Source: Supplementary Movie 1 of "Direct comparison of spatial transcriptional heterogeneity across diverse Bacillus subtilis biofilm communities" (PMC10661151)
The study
The authors compare gene expression between populations of B. subtilis strain NDmed grown in different ways (swarming on semisolid agar, static liquid, shaken liquid), using RNA-seq of separately collected populations and fluorescent transcriptional reporters in living cells.

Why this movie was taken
It gives a whole-plate view of the swarming model. Strain GM3924 (NDmed background) carries two transcriptional fusions: green (Gfp) reports transcription of hag, the flagellin gene, used as a motility reporter; red (mCherry) reports transcription of tapA, from the tapA-tasA biofilm matrix operon. Where both signals overlap, the colour appears yellow to orange. By the methods, a 2 µl drop of diluted culture is placed at the centre of a 10 cm plate of synthetic B-medium with glucose and 0.7% agar, and kept at 30 °C. A custom imaging device inside an incubator took one fluorescence image every 5 min; the printed clock runs from 00:00 to 20:00 (read as hours:minutes). Single panel; scale bar 10 mm. The dish rim is visible.

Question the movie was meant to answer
How does the bacterial population occupy the plate over time, and where and when is each reporter expressed?

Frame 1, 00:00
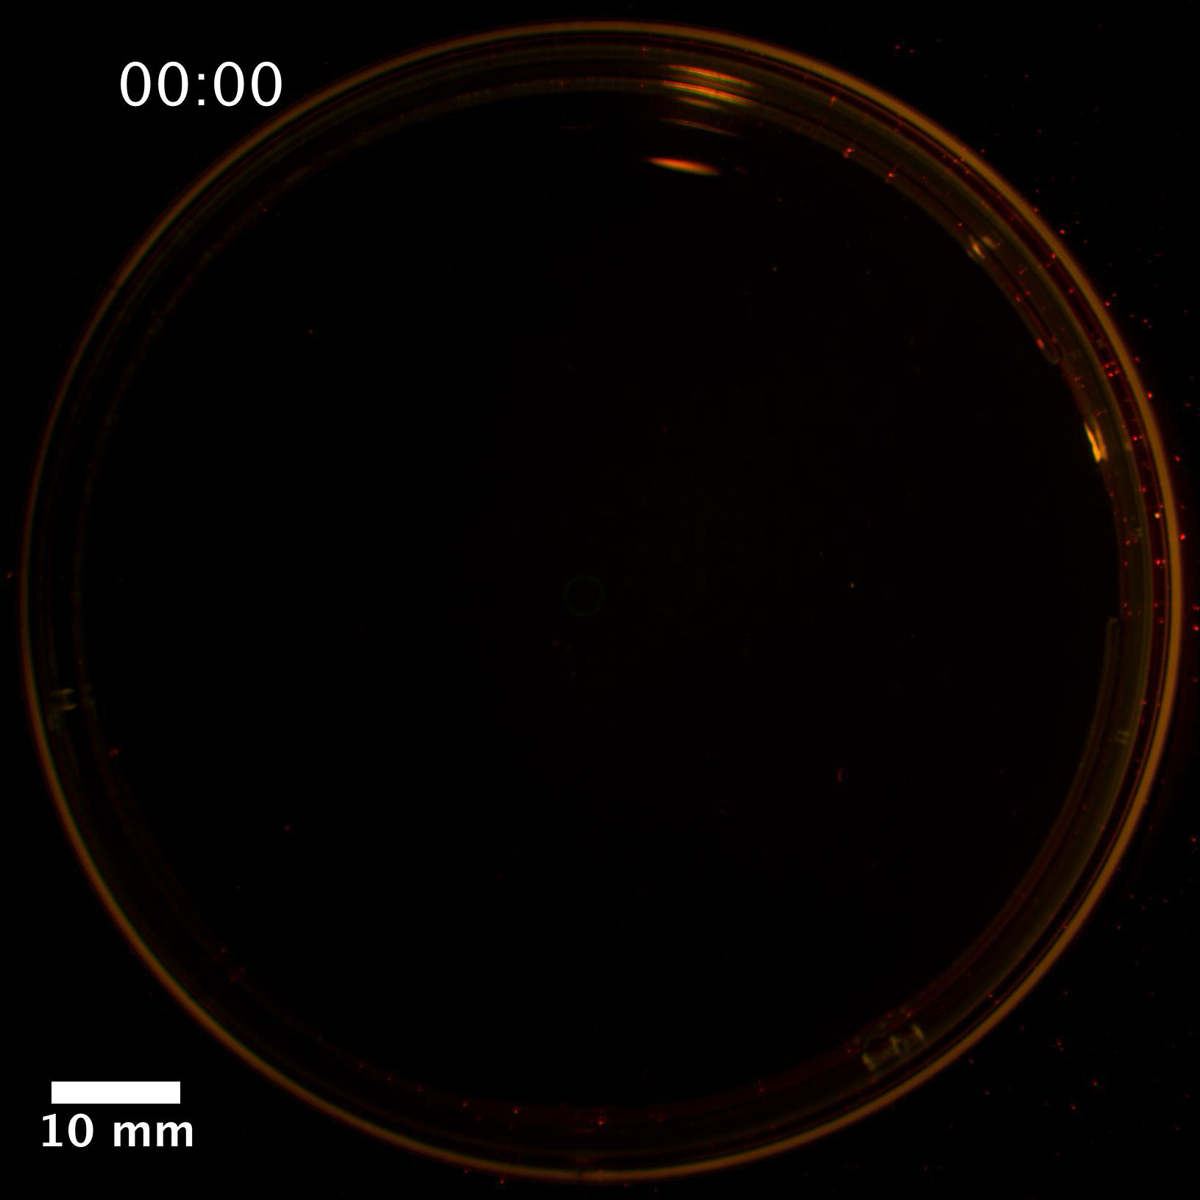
A small founding population of Bacillus subtilis sits at the centre of a moist, soft agar plate, too sparse to give appreciable fluorescence from either reporter. B. subtilis normally swarms after a lag in which cells multiply, build more flagella and secrete surfactin, a lipopeptide that lowers surface tension so that rafts of cells can glide in a thin liquid film. Flagellin, encoded by hag, is transcribed by RNA polymerase carrying SigD. The matrix operon tapA-sipW-tasA, which supplies the TasA fibres that bind biofilm cells together, is repressed by SinR until Spo0A activity induces the antagonist SinI. In other work these programmes often exclude each other within a single cell, with SlrR helping to shut down motility genes in matrix producers. The hag and tapA reporters therefore ask whether a spreading population separates the two states in space or time. Each pixel here pools very many cells, so overlap would not prove co-expression in one cell, and stable fluorescent proteins can outlast transcription.

At present only a faint ring about 3 mm across marks the inoculum; it is probably the drop's edge, perhaps with cells gathered there. The surrounding agar is uncolonised as far as fluorescence can tell, and the rim's glow is not bacterial.

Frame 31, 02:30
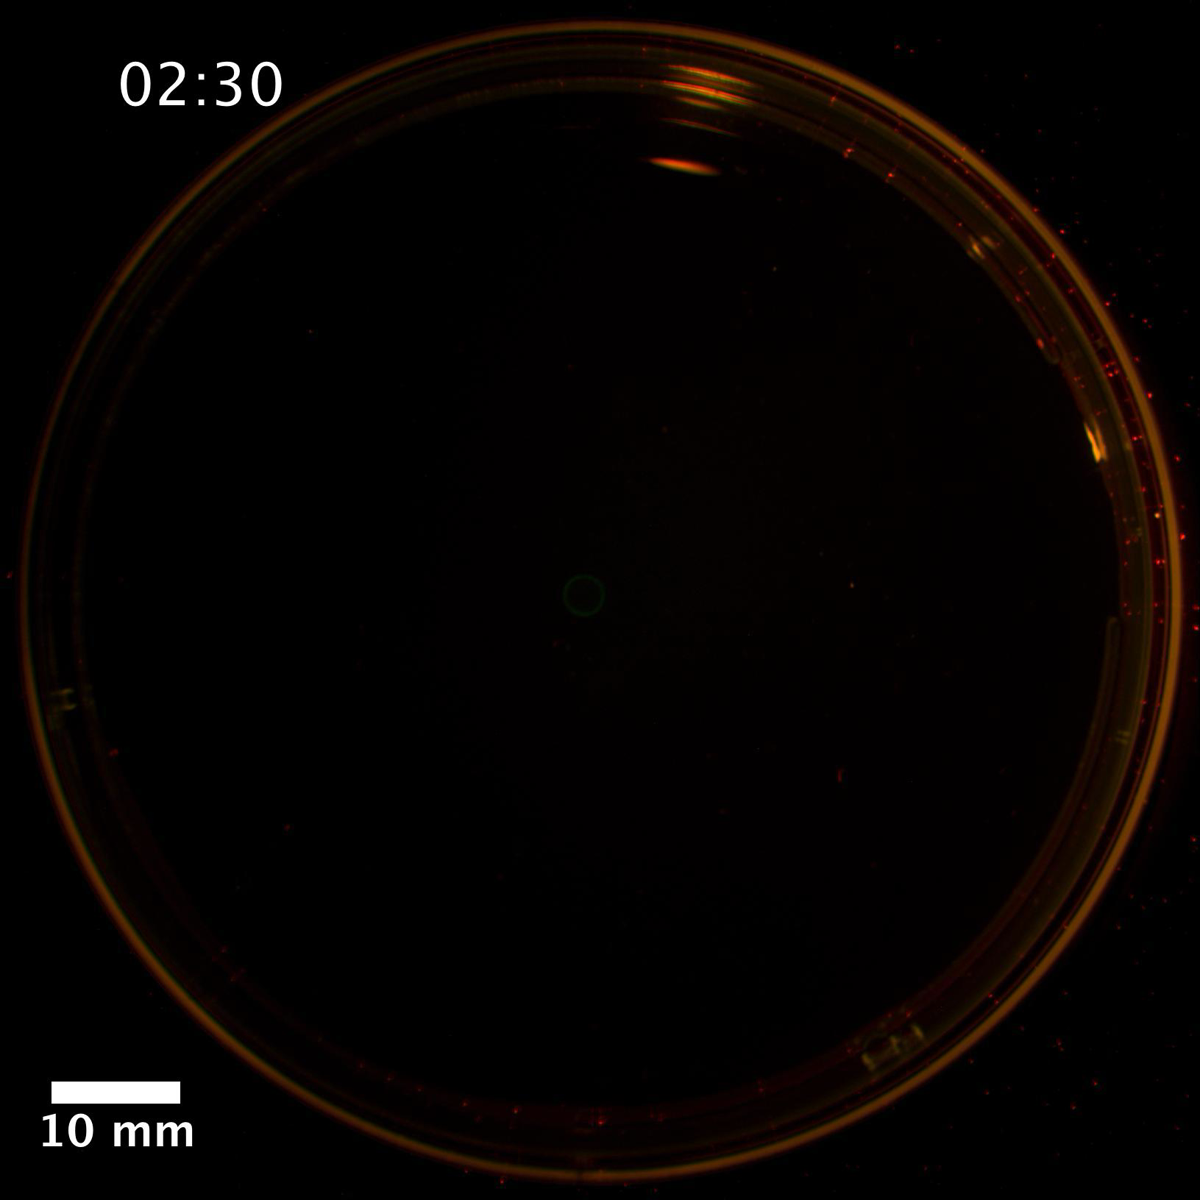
The founders are still in the swarming lag, but they are now probably multiplying in place and making new hag-driven Gfp. The ring at the inoculum brightens gradually over these 2.5 hours, most clearly in the last hour, while its diameter stays near 3 mm. A rising signal argues against Gfp merely carried over from the preculture, although the pooled fluorescence cannot tell more cells from more hag transcription per cell. Because the gain follows the ring, the earlier idea that cells were gathered at the drop's edge looks stronger; flow in the drying drop may have carried them there.

Transcribing the flagellin gene evidently is not enough to move the population. In other work, swarming starts only once cells are dense enough, with enough flagella and surfactin to wet the surface; that threshold has probably not been reached. No tapA signal is detectable in the ring, so any matrix expression remains below what this whole-plate view can detect.

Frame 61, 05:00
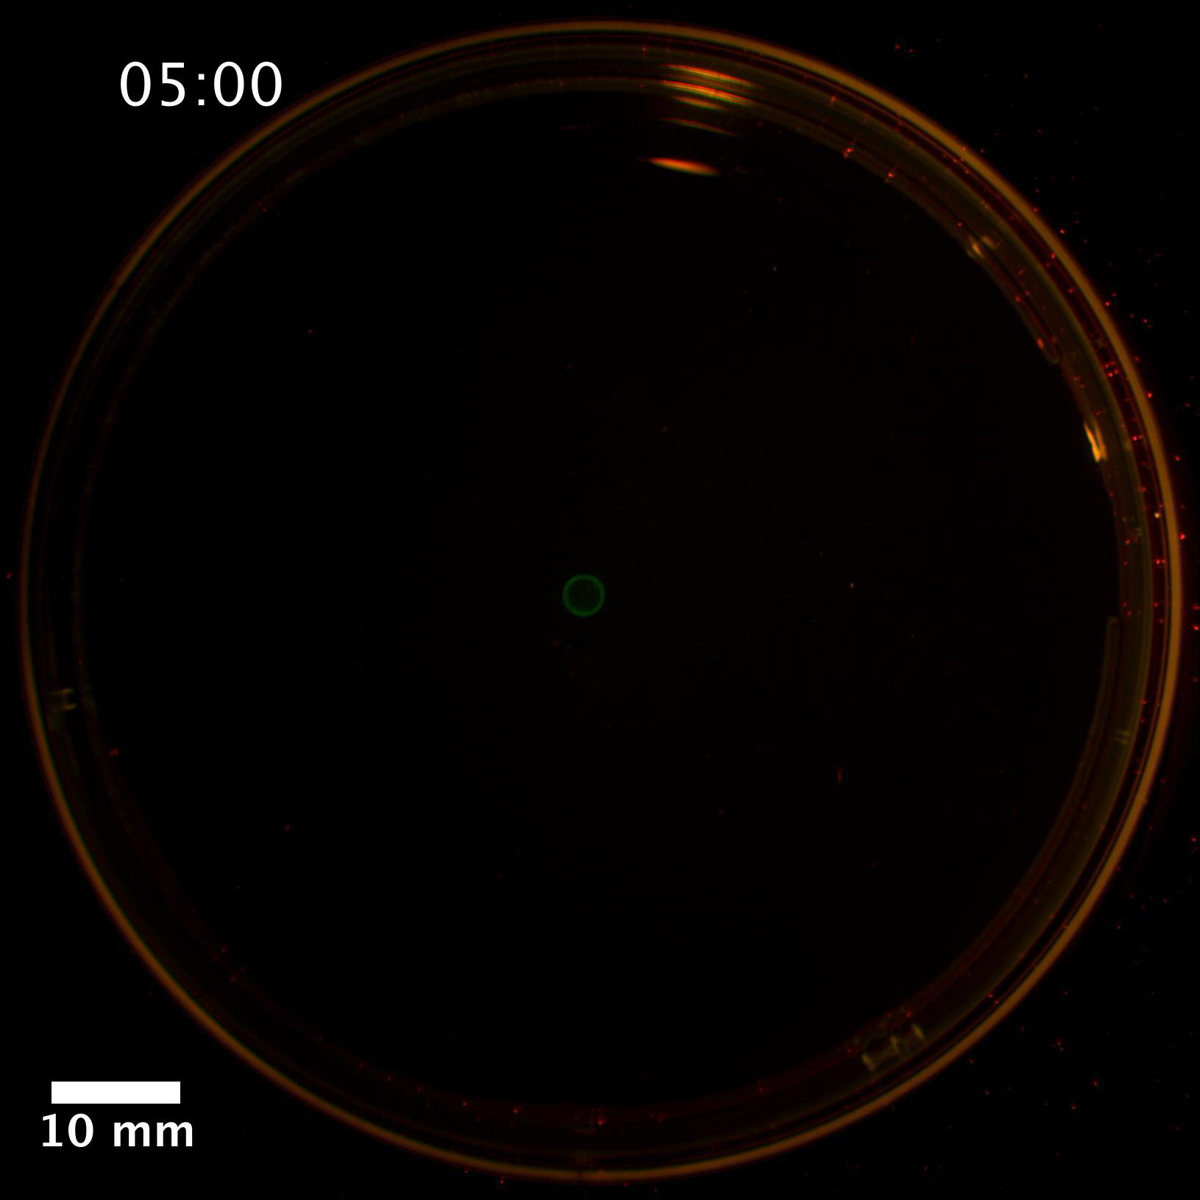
The founding population is still confined to the inoculum and is building a denser colony whose hag promoter remains active. Gfp at the ring climbs smoothly, doubling about every 1.7 to 2 hours. Laboratory B. subtilis divides about every 110 minutes in liquid B-medium at 30 °C (PMC5296600), so growth at a steady hag level could account for most of the rise. A weaker hag signal now fills the interior, so cells inside the drop's footprint are contributing too. The edge probably stays strongest because it started with more cells, though nutrients drawn from uncolonised agar could also favour it.

The ring's diameter is still about 3 mm, so neither growth nor motility has pushed the border outward measurably in five hours. Flagellin transcription therefore precedes migration by hours. What is missing is probably crowding, a wet enough film or a wide enough surfactin zone. Surfactin itself may already be present, since the authors describe its ring starting within the first hour in their brightfield companion movie. The tapA reporter remains undetectable.

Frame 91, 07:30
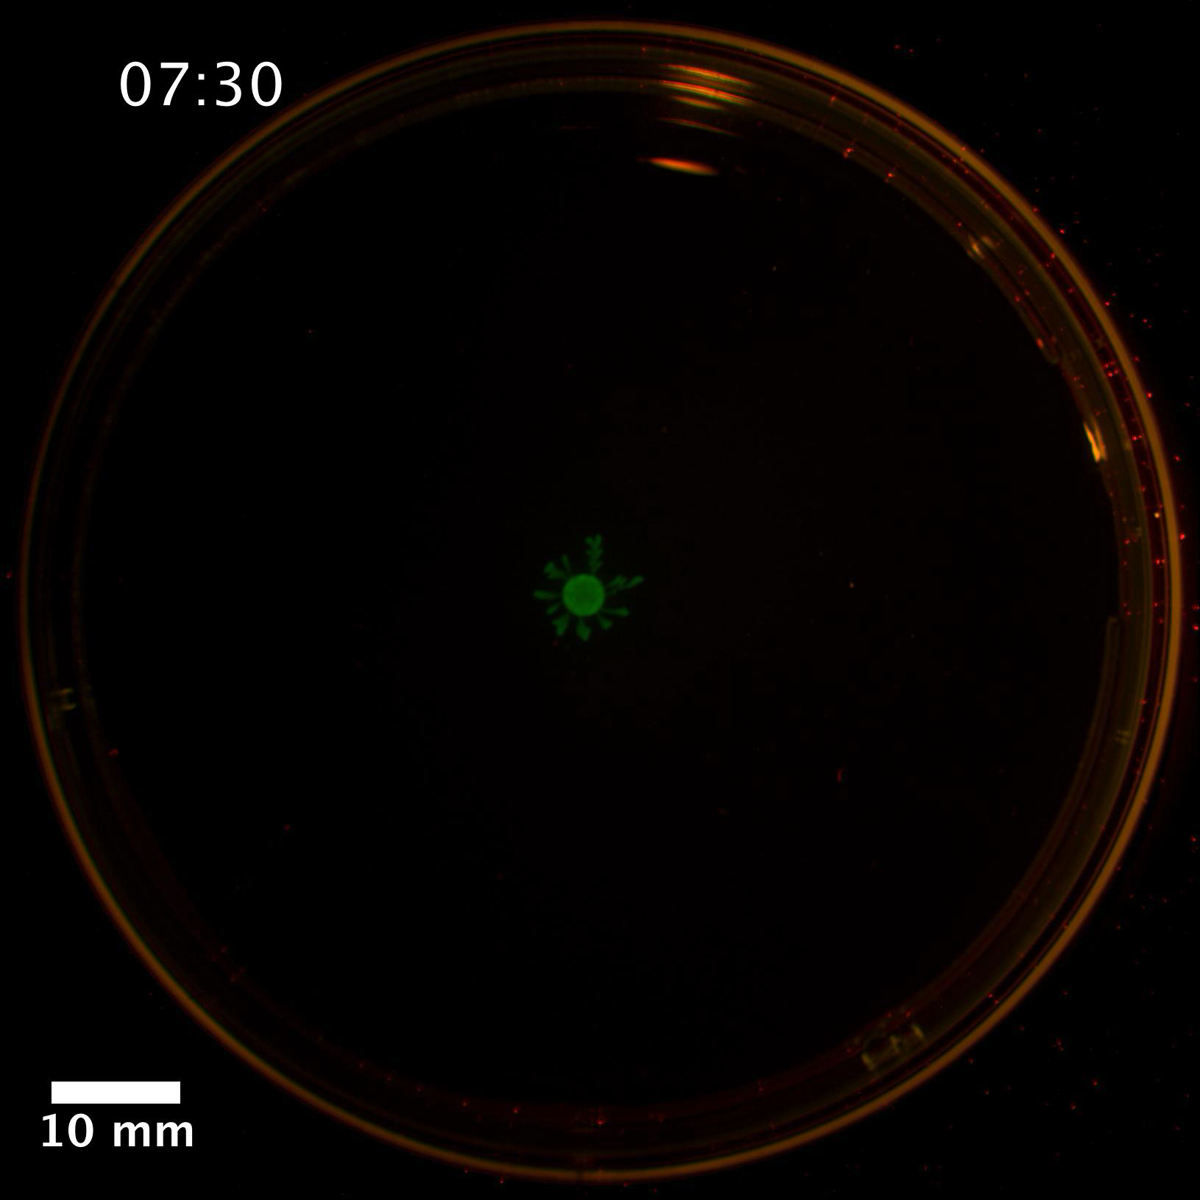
The population has ended its lag and begun to swarm: a first bud swells from the inoculum's edge at about 06:25, about eight are out by 06:40, and they lengthen into about ten separate dendrites. The longest reach about 3 mm beyond the founder colony by 07:30, roughly 3 mm per hour, far faster than colony growth alone usually moves a border. Flagella probably drive this, with surfactin wetting the agar ahead; in other work on synthetic medium, a surfactin zone spreads from the colony minutes before such buds burst out (PMC5296600). Near-simultaneous emergence fits a threshold in density or wetting reached colony-wide. Several dendrites already widen or branch at their tips.

The dendrites carry hag signal but are dimmer than the core, probably because their cells form a thin layer (a monolayer in the same work), not because each cell transcribes less. Before the buds appear, Gfp inside the founder colony doubles in about an hour or less, faster than division alone should allow, so rising hag transcription per cell or cells moving inward probably contribute. The interior then matches the rim. The tapA reporter is still undetectable, so swarming starts without visible matrix expression.

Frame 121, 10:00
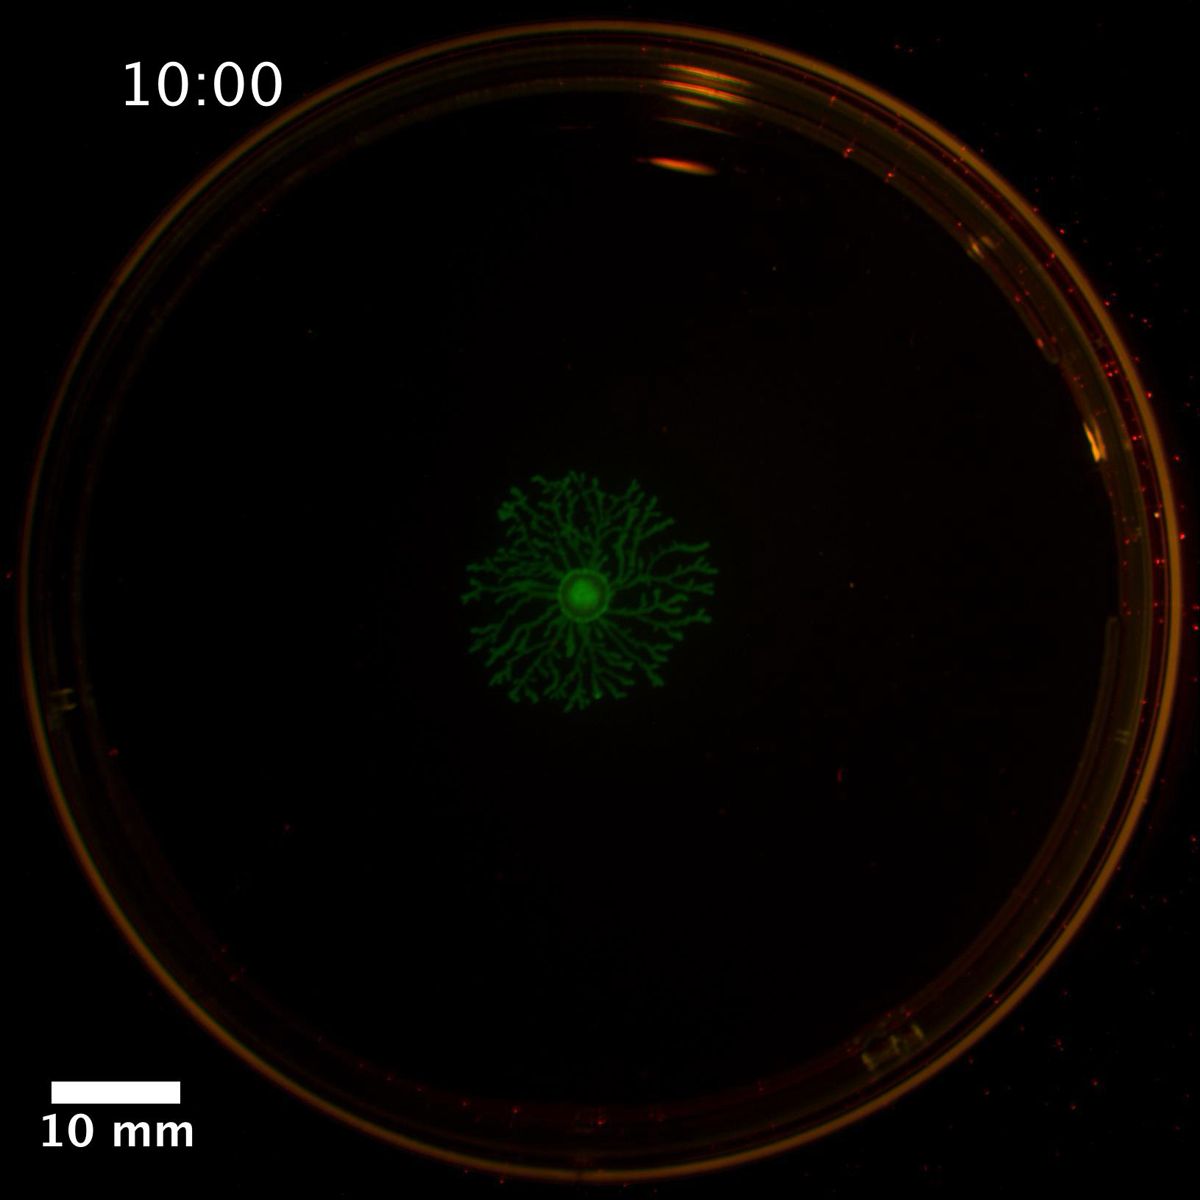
The swarm is now in steady expansion, its front advancing about 2.4 mm per hour and carrying the community from roughly 7 to 19 mm across. Dendrite tips split repeatedly, turning about ten arms into dozens of branches that fill the widening circumference, yet neighbours mostly stay separate. Surfactin spreading ahead of each arm and local nutrient depletion could both keep branches apart.

The advancing tips leave behind a layer of nearly even hag signal. In other work on such dendrites, swarmers in the last 1 to 2 mm multiply and leave quiescent descendants as the stems (PMC5296600), so this layer need not be fed from the founder colony. From about 08:45 that colony reorganises into a brighter centre, a dimmer band and a thin rim, with its border creeping to nearly 4 mm. Total Gfp over the colony keeps rising, so the band probably dims because cells spread outward, though lower hag transcription there is possible.

From about 09:20 a very faint tapA-channel signal exceeds Gfp spill-over in the founder colony. Basal tapA expression or autofluorescence of the thickening colony could explain it; the dendrites show none.

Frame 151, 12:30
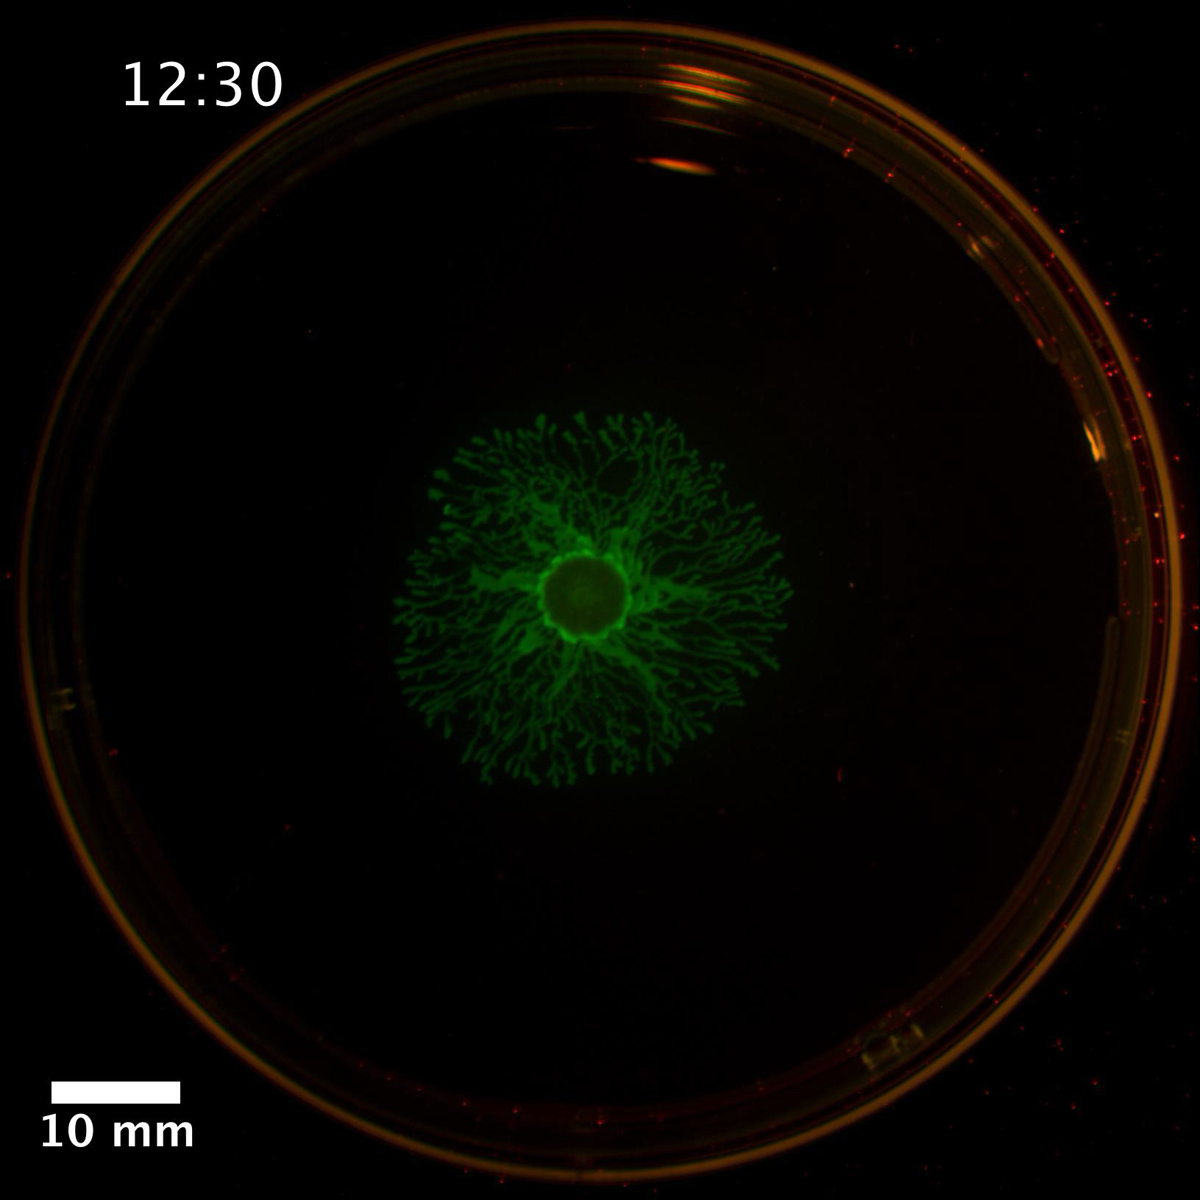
The founder colony is spreading and losing hag signal per unit area, so it begins to stand apart from the swarm. Gfp at its centre halves between about 10:00 and 12:20 while the colony widens from 4 to nearly 7 mm behind a scalloped, strongly hag-expressing rim. Gfp summed over the widening colony still rises, so cells thinning out could explain much of the fall; lower hag transcription or poor oxygen supply to maturing Gfp remain possible. The faint tapA-channel signal does not switch on here: it climbs until about 11:00, then stays level while the area carrying it grows. It looks stronger mainly because Gfp around it fades. Early matrix-operon expression is plausible, since slowing growth raises Spo0A activity and SinI then relieves SinR repression (PMC10134886), but autofluorescence is not excluded. Overlapping signals may come from different cells.

From about 11:00, broad hag-positive sheets fill gaps between dendrite bases. In other work, multilayered growth starts at the bases and spreads outward (PMC5296600), so local growth and sideways spreading are probable; migration from the rim is possible too. The dendrite front advances about 2.2 mm per hour, reaching 30 mm across without detectable tapA.

